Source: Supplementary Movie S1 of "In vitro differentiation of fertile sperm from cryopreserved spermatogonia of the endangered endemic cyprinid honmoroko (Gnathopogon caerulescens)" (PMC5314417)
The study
The authors dissociate testes of honmoroko (Gnathopogon caerulescens), a small endangered cyprinid fish from Lake Biwa, Japan, and culture the cells in medium with growth factors and hormones at 18 °C. They study how male germ cells behave and develop outside the body, in adherent or suspension culture.

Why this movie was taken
It is part of the basic description of the adherent culture. Cells freshly isolated from a non-spawning (September) adult were plated with the somatic cells of the testis; in this type of culture germ cells sit as colonies on a layer of flat, fibroblast-like testicular somatic cells. The movie was recorded at day 21 of culture. It is a single panel of transmitted light on an inverted microscope, with no fluorescent marker or stain described; colours are not labels. The white scale bar at lower right is 50 µm. The frame interval and playback speed are not stated, and no clock is printed.

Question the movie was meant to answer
What do the cells in the adherent culture look like at day 21, and is any movement visible and, if so, where?

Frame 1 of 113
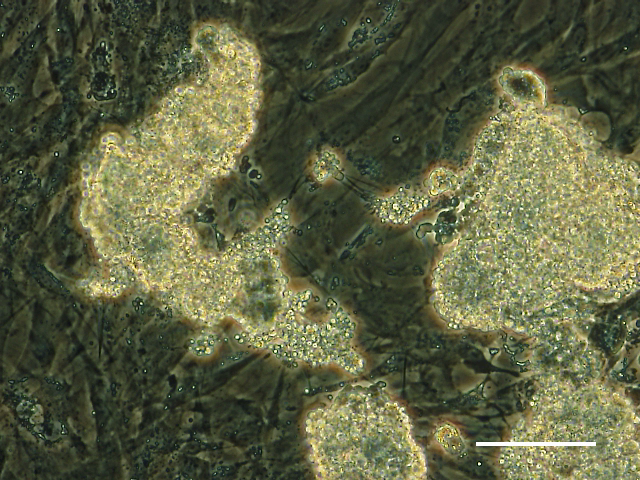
This culture keeps together the two partners that make sperm in a fish testis: germ cells and the somatic cells that support them. In the intact fish, Sertoli cells enclose clones of germ cells in cysts, where spermatogonia divide, pass through meiosis and become small, compact spermatids that grow flagella. Dissociation breaks up the cysts, so the experiment asks how germ cells organise and develop when they have only a somatic layer, growth factors and hormones. The donor was out of season, so its testis probably held mainly early germ cells, although leftover sperm cannot be ruled out.

At day 21 the somatic cells have spread into a flat, fibroblast-like layer, and the germ cells have gathered on it in thick, bright, phase-refractile colonies, some more than 100 µm long. Fine strands, probably somatic cell processes, run between neighbouring clumps. Where a colony thins at its edge, individual round cells can be resolved. Many are only about 2–3 µm across, much smaller than typical fish spermatogonia and closer to spermatids or sperm heads, though unstained shape cannot prove their stage. One colony contains a darker, blurred patch, perhaps a cavity or a thinner region. Flagella are not resolved, and one frame cannot show whether anything beats.

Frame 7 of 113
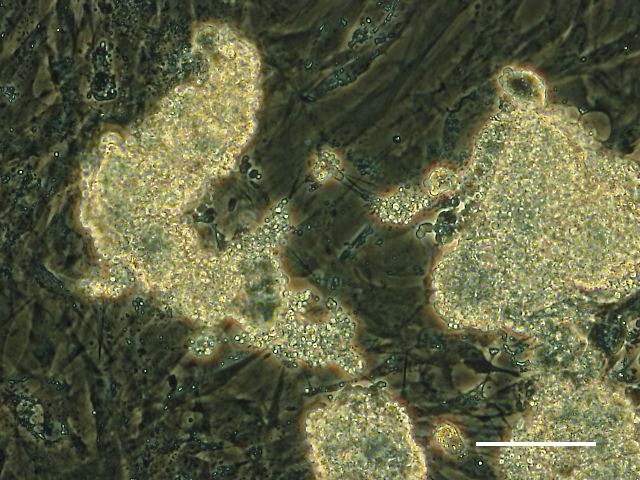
The loosely packed germ cells at the colony margins are being shaken in place, while the thick colonies and the flat somatic layer stay still. In the left-hand colony's thin edge, along its narrow arm and in a small separate cluster beside it, cells shift by about 0.1 µm per frame, roughly ten times the jitter of the thick colonies. The darker patch itself barely moves. Its outline changes because a pale rounded body at its margin, about two cell widths across, swings over the patch and back within two frames. Some of the fine strands between clumps sway as well, so the activity is not limited to one spot.

Restless motion with no travel would fit flagella beating on spermatids or sperm held by their neighbours. That is a guess, since no single flagellum is resolved. Thermal jostling could look similar over so few frames, and without a frame interval no beat rate can be assigned.

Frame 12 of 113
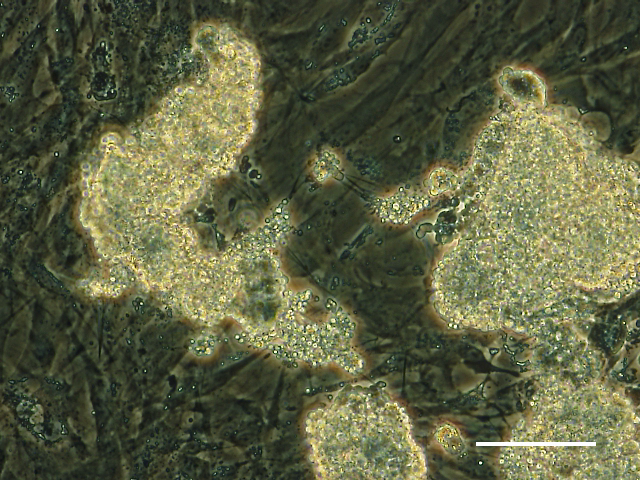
The margins of several colonies stay active, and the movement now includes slender structures as well as round cells. Beside the round clump where the right-hand colony's arm begins, a dark tapered bundle comes into focus and sways by about 1 µm. It could be a somatic cell process pulled by moving neighbours, or flagella stuck together in a tuft. Next to the darker patch in the left-hand colony, the pale body withdraws, so more of the dark area shows. The patch neither grows nor has its contents stirred.

Sustained agitation at separate places would fit flagella bending back and forth, driven by ATP-powered dynein sliding their microtubules, on cells held too tightly to swim away. That remains a guess, because no single flagellum is resolved. The flat somatic sheet shows no movement, so contraction of the layer is an unlikely cause.

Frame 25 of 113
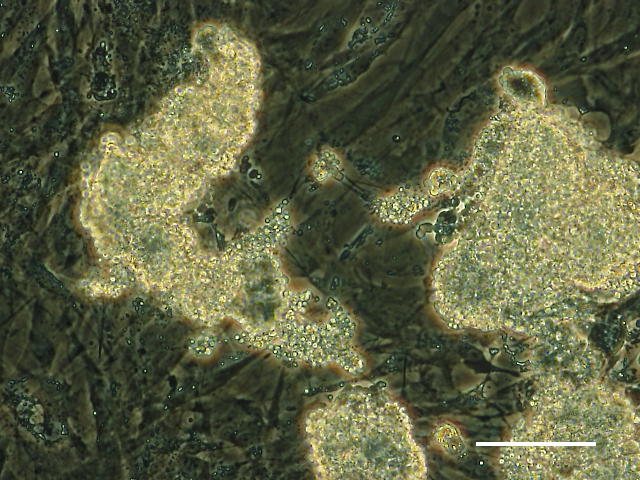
Something keeps pushing the marginal germ cells back and forth, and the structures that join the groups move too. The strand that runs from the left-hand colony's narrow arm to its thin edge shifts sideways by almost 1 µm, while the round cells at its arm end also shift. A strand tied to shaken cells could be pulled passively; one made of bundled flagella could bend by itself. A group of three small round cells at the rim of the thin edge rocks as a unit by about 0.4 µm without separating.

The pale body beside the darker patch swings in over the patch about three times and comes back each time, so the changing outline records a moving neighbour, not a cavity opening. No cell swims free. The thick colonies and the somatic sheet stay still, which rules out stage vibration as the cause. Individual flagella remain unresolved.

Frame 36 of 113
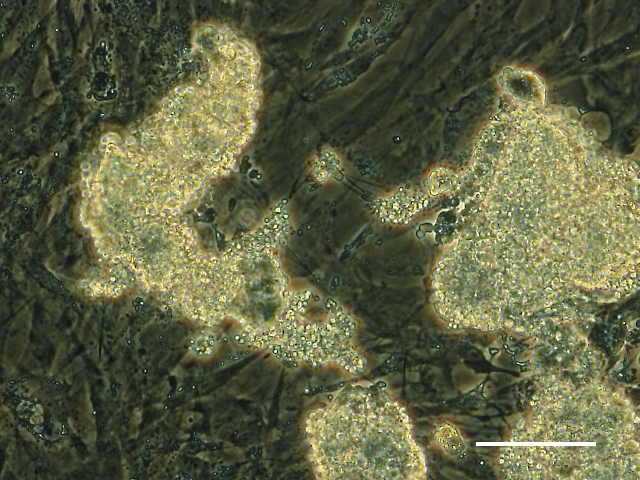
The motion at the colony margins is now hard to explain by thermal jostling alone. The pale body beside the darker patch, which is larger than a single small germ cell, jumps over the patch and back within a few frames. The tapered bundle at the right-hand colony's clump sways by more than 1 µm. Both move several times further per frame than the tiny bodies lying loose on the somatic layer, yet both keep returning. Brownian motion would move small free bodies more than larger, held ones, so an active driver is likely.

Flagella beating on crowded spermatids or sperm would supply that drive. The small round cells along the thin edge shift and change contrast without leaving their groups, as if rocked. The darker patch keeps its position and texture, and the thick colonies and the somatic sheet stay still.

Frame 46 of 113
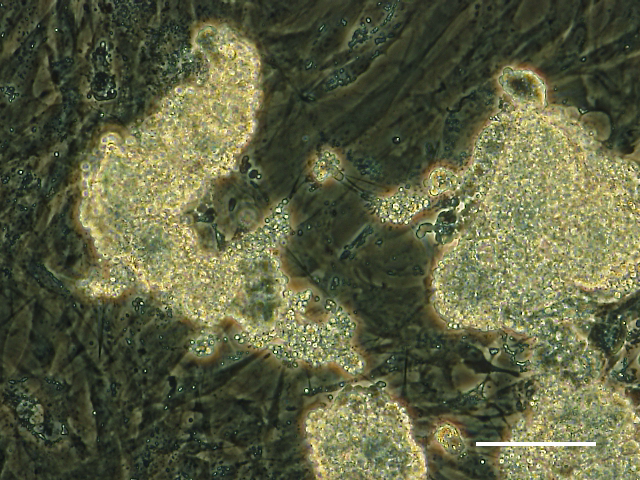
The agitation at the margin of the left-hand colony is fast. The pale body withdraws until the dark area beside it is at its widest, and two frames later it lies across that area again. The darker patch under it does not move, so this is a body tilting or swinging at the patch's edge, not a stirred cavity. It may be a loosely attached germ cell or a small group of them, since it is wider than the 2–3 µm cells around it.

The three round cells at the rim of the thin edge tilt together by about half a micrometre and stay joined, while the strands reaching the right-hand colony's arm are quieter than before. Different groups therefore vary in activity, which fits local drivers such as the flagella of the cells concerned better than a current in the medium. No cell swims free, and no single flagellum can be seen.

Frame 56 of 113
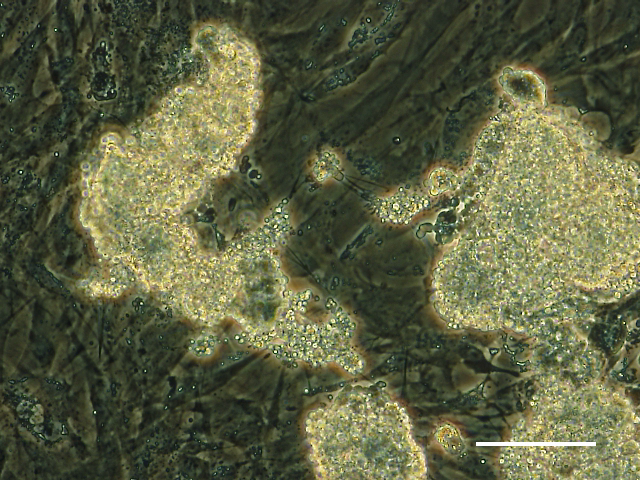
The left-hand colony's margin keeps moving at the same quick pace. The pale body covers part of the darker patch for about three frames, swings clear for two, then covers it again. The slow widening and narrowing that widely spaced frames suggest is only sparse sampling of this rapid motion. The three round cells at the rim of the thin edge turn as a unit by about half a micrometre, so their relative brightness changes as they tilt, and the strand from the narrow arm shivers from frame to frame.

Rapid, repeated displacement with no net travel fits flagella beating on spermatids or sperm held by their neighbours, and argues against crawling or growth. Because the playback speed is unknown, I cannot give a beat rate. The thick colonies and the flat somatic sheet stay still, and no cell swims free.

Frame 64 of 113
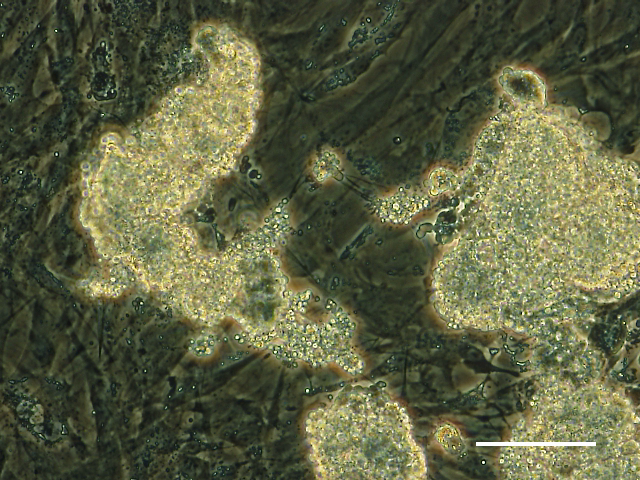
The agitation carries on at the margins with no sign of tiring, and other groups now take the larger share. The small cluster lying apart from the left-hand colony rocks by about half a micrometre, its strongest movement so far, and the strands fanning into the right-hand colony's arm sway more than before. The pale body beside the darker patch withdraws and swings back within about two frames. Since these groups are not connected and do not move together, each probably holds its own driver.

Such sustained motion needs a continuing source of energy, and flagella beating on crowded spermatids or sperm remain the likeliest one. The loose bodies outside the colonies only wander slowly, as Brownian particles would, so they do not account for these quicker, bounded movements. The thick colonies, the interior of the darker patch and the somatic sheet show no clear movement.

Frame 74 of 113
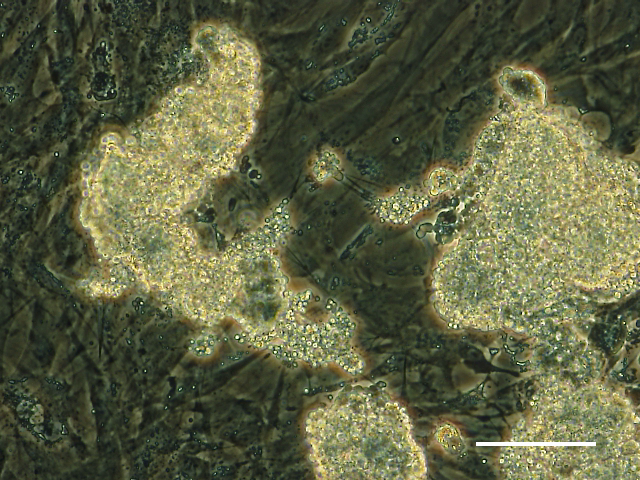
The marginal germ cells and the slender structures beside them keep moving in place. The tapered bundle at the right-hand colony's clump swings toward an upright position, by almost 1 µm, and the strands near the arm still sway. The pale body beside the darker patch swings in and out about twice and ends withdrawn. Nothing is released, and the flat somatic sheet and thick colonies stay still.

Beating flagella remain the best guess, but with one complication. In cyprinids the high osmolality of seminal plasma, about 300 mOsm/kg in carp, keeps mature sperm immotile (PMC6294815). If this medium is near body osmolality, persistent motion would be unusual for quiescent stored sperm. Motile sperm have formed in cultures of other fish germ cells (PMC9312933), so weak beating on spermatids or newly formed sperm is worth considering. These frames resolve neither single flagella nor cell stage, so they cannot decide.

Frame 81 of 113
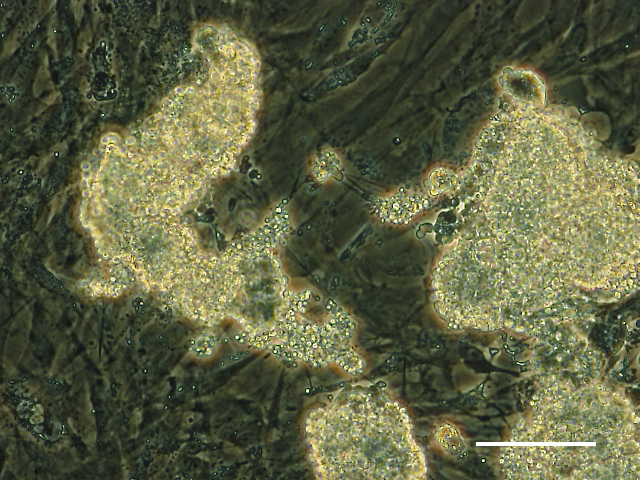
The movement stays with the loosely packed cells and slender structures at the colony margins. The tapered bundle at the right-hand colony's clump is now seen over a greater length, well over 10 µm, as more of it comes into focus; a tuft of flagella or a thin cell process could have this form. Beside the darker patch, the pale body swings over the patch again, while the small round cells right next to it shift by only a few hundredths of a micrometre per frame. Motion can therefore differ sharply between neighbours.

In the fish testis, sister germ cells joined by cytoplasmic bridges mature in synchrony, so small groups could reach the flagellated stage together. This is speculative. Activity in several separate groups does not single out one clone, neither single flagella nor lineage is visible, and motion deep inside the still, thick colonies could be hidden.

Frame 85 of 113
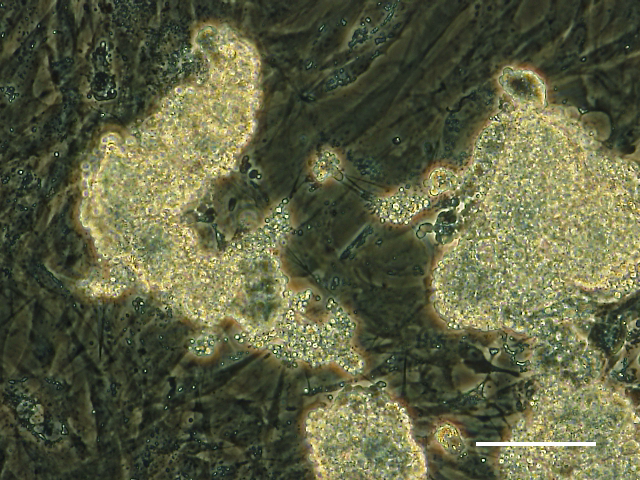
The pale body beside the darker patch makes its largest jumps so far, about 1 µm per frame. It lies across the patch, swings clear in a single frame, then returns along a slanting line, which leaves the dark area shaped like a wedge. It is therefore pushed in varying directions and does not swing between two fixed positions. One or several flagella beating unevenly on a held cell could do this. The darker patch under it stays still.

At the right-hand colony's clump, the tapered bundle tilts back by almost 1 µm from its upright position, and the three round cells at the rim of the left-hand colony's thin edge rock together. None of these structures leaves its place. The somatic sheet and the thick colonies remain still, so the force is generated locally, near the cells that move.

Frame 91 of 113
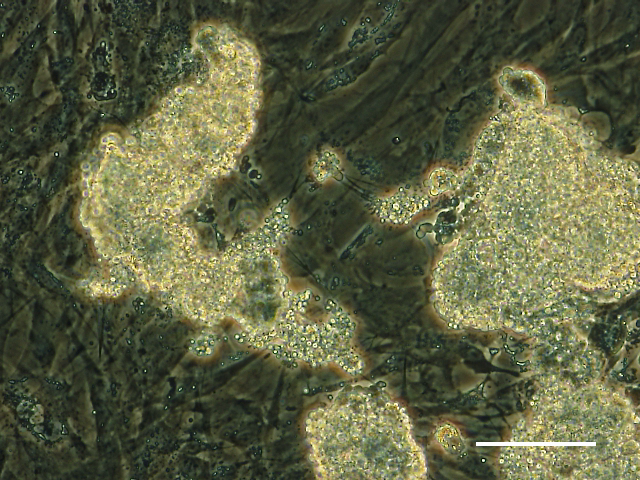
Activity now falls in some groups and continues in others. The tapered bundle at the right-hand colony's clump is almost still, and the pale body beside the darker patch makes smaller movements and slowly draws back. Over the same frames, the strands fanning into the nearby arm still sway by about 0.7 µm, and the three round cells at the rim of the left-hand colony's thin edge keep rocking.

This unevenness is informative. A current, a shaken stage or a focus change would affect neighbouring structures together, whereas intermittent beating by flagella on separate cells would not. Clumped flagella that pause or lose their grip on the bundle could explain its rest. That is a guess, since single flagella are not resolved. The thick colonies and the somatic sheet show no clear movement, and no cell swims free.

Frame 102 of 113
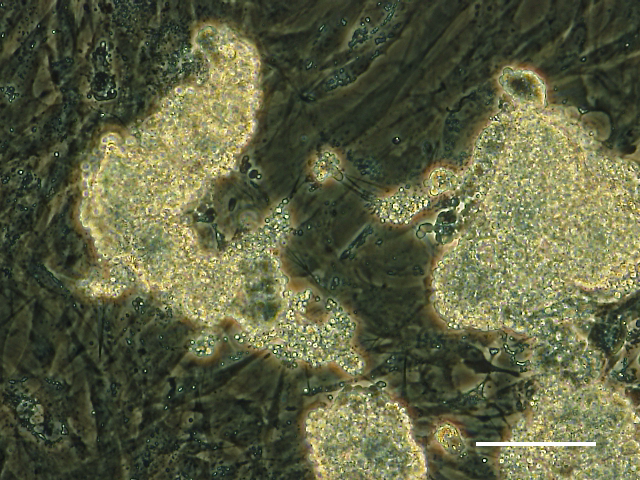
The quiet structures become active again. The tapered bundle at the right-hand colony's clump resumes swaying, by about 0.8 µm, so its rest was a pause and not the end of its movement. The pale body beside the darker patch swings in over it and then draws back. The small separate cluster and the tip of the left-hand colony's thin edge rock by about a third of a micrometre.

At the lower corner of the right-hand colony, round cells also shimmer slightly more than those in its thick centre. Shaking in separate colonies suggests that the driver occurs wherever germ cells lie in thin or loosely packed groups, or at least that it can be seen there. Flagella on crowded, held germ cells remain the likeliest cause, though none is resolved singly. The somatic sheet stays still and no cell swims free.

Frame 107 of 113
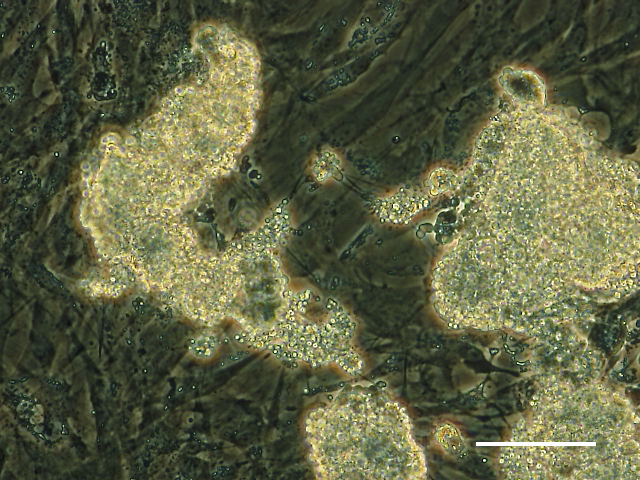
Several marginal groups are shaken strongly at once. The pale body beside the darker patch swings in, clears and returns within about four frames; the cells of the left-hand colony's narrow arm and the tip of its thin edge make some of their largest movements so far; and the tapered bundle at the right-hand colony's clump sways. All of them stay attached. The moving structures are germ cells and slender strands, and the flat somatic sheet does not shorten or shift, so contraction of the layer is not the driver.

Motile microbes are another possible stirrer, but they would probably also cross the open medium. There, loose bodies only wander near their starting places and nothing swims. Flagella beating on held spermatids or sperm remain the better explanation, though germ-cell motility is still an inference because no single flagellum is resolved.

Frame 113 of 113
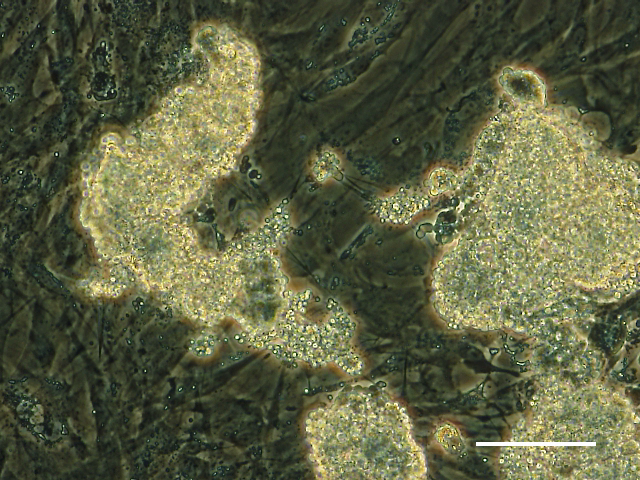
The marginal germ cells are still being shaken as the movie ends. The pale body beside the darker patch swings over it, clears and partly returns, by about a micrometre, or less than one cell width. The tip of the thin edge shifts by about 0.4 µm. Movement this quick and bounded, in bodies held by their neighbours, probably needs an active driver, and beating flagella remain the best candidate.

Overall, the day-21 culture holds thick germ-cell colonies on a flat, still somatic layer. Clear motion occurs in the thin, loosely packed margins of both large colonies, in a small separate cluster and in some of the strands and bundles beside them. If flagella drive it, some germ cells there are flagellated and have working dynein motors. The movie cannot show whether they formed in culture or were left over from the donor, because it resolves no single flagellum and follows no cell's history.

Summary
In a fish testis, Sertoli cells enclose clones of germ cells that mature together into flagellated sperm. At day 21, this dissociated culture keeps germ and somatic cells together without that original architecture. Somatic cells form a flat, fibroblast-like layer, and germ cells sit on it in thick refractile colonies, some over 100 µm long, linked by fine strands.

Only frame numbers give time here. Throughout frames 1–113, loosely packed germ cells at the colony margins are shaken in place, while the thick colonies and the somatic sheet stay still. A pale body beside the dark patch in the left-hand colony swings over the patch and back within one to three frames (frames 43–51, 81–85, 103–107); the patch itself does not move. Round cells in the thin edge, the narrow arm and a separate cluster rock by a few tenths of a micrometre, and some strands and a tapered bundle sway by up to about 1 µm. The sites move largely independently, and nothing swims free. Beating flagella on crowded spermatids or sperm are the likeliest driver, but this is inferred.

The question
The movie answers this well for appearance and place, less well for cause. It shows germ-cell colonies on a flat somatic layer, with round cells, many about 2–3 µm across, resolved at the thin edges (frame 1). Movement is visible in the thin edge and arm of the left-hand colony, a small cluster beside it, the arm and lower corner of the right-hand colony, and several strands; compare frames 46–51 and 81–85. Loose bodies outside the colonies wander slowly, as in Brownian motion, whereas the larger moving body and the bundle jump further per frame and return, which favours an active driver. No single flagellum is resolved, cell stage is unproven and beat rate is unknown. Motion deep in the thick colonies could be missed. The authors' legend calls these cells motile sperm differentiated in vitro.

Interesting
First, agitation persists at several separate sites without release, although high osmolality normally keeps cyprinid sperm immotile (PMC6294815). In the authors' water-activation movie of cultured sperm, motion rises sharply after water is added. The motion here may therefore be weak beating by new sperm or spermatids. I am sure of the motion, but only moderately sure of its cause. High-speed imaging and a dynein inhibitor would test it.

Second, the swaying strands and bundle could be somatic processes pulled by moving cells, or flagella stuck together. In the authors' suspension culture, similar tapered tufts project from the aggregate's rim and some sway strongly, which makes flagellar tufts plausible; confidence is low to moderate. Acetylated-tubulin staining with a somatic marker would separate these.

Third, many edge cells are small and similar in size, so they may be haploid. The authors' time-lapse of cryopreserved cells starts at day 4 with scattered cells, some labelled spermatogonia, and ends at day 18 with colonies and labelled spermatozoa. That supports formation in culture, but in another preparation. DNA content, a viability stain and EdU given early would test whether these cells are living spermatids or sperm made in the dish.

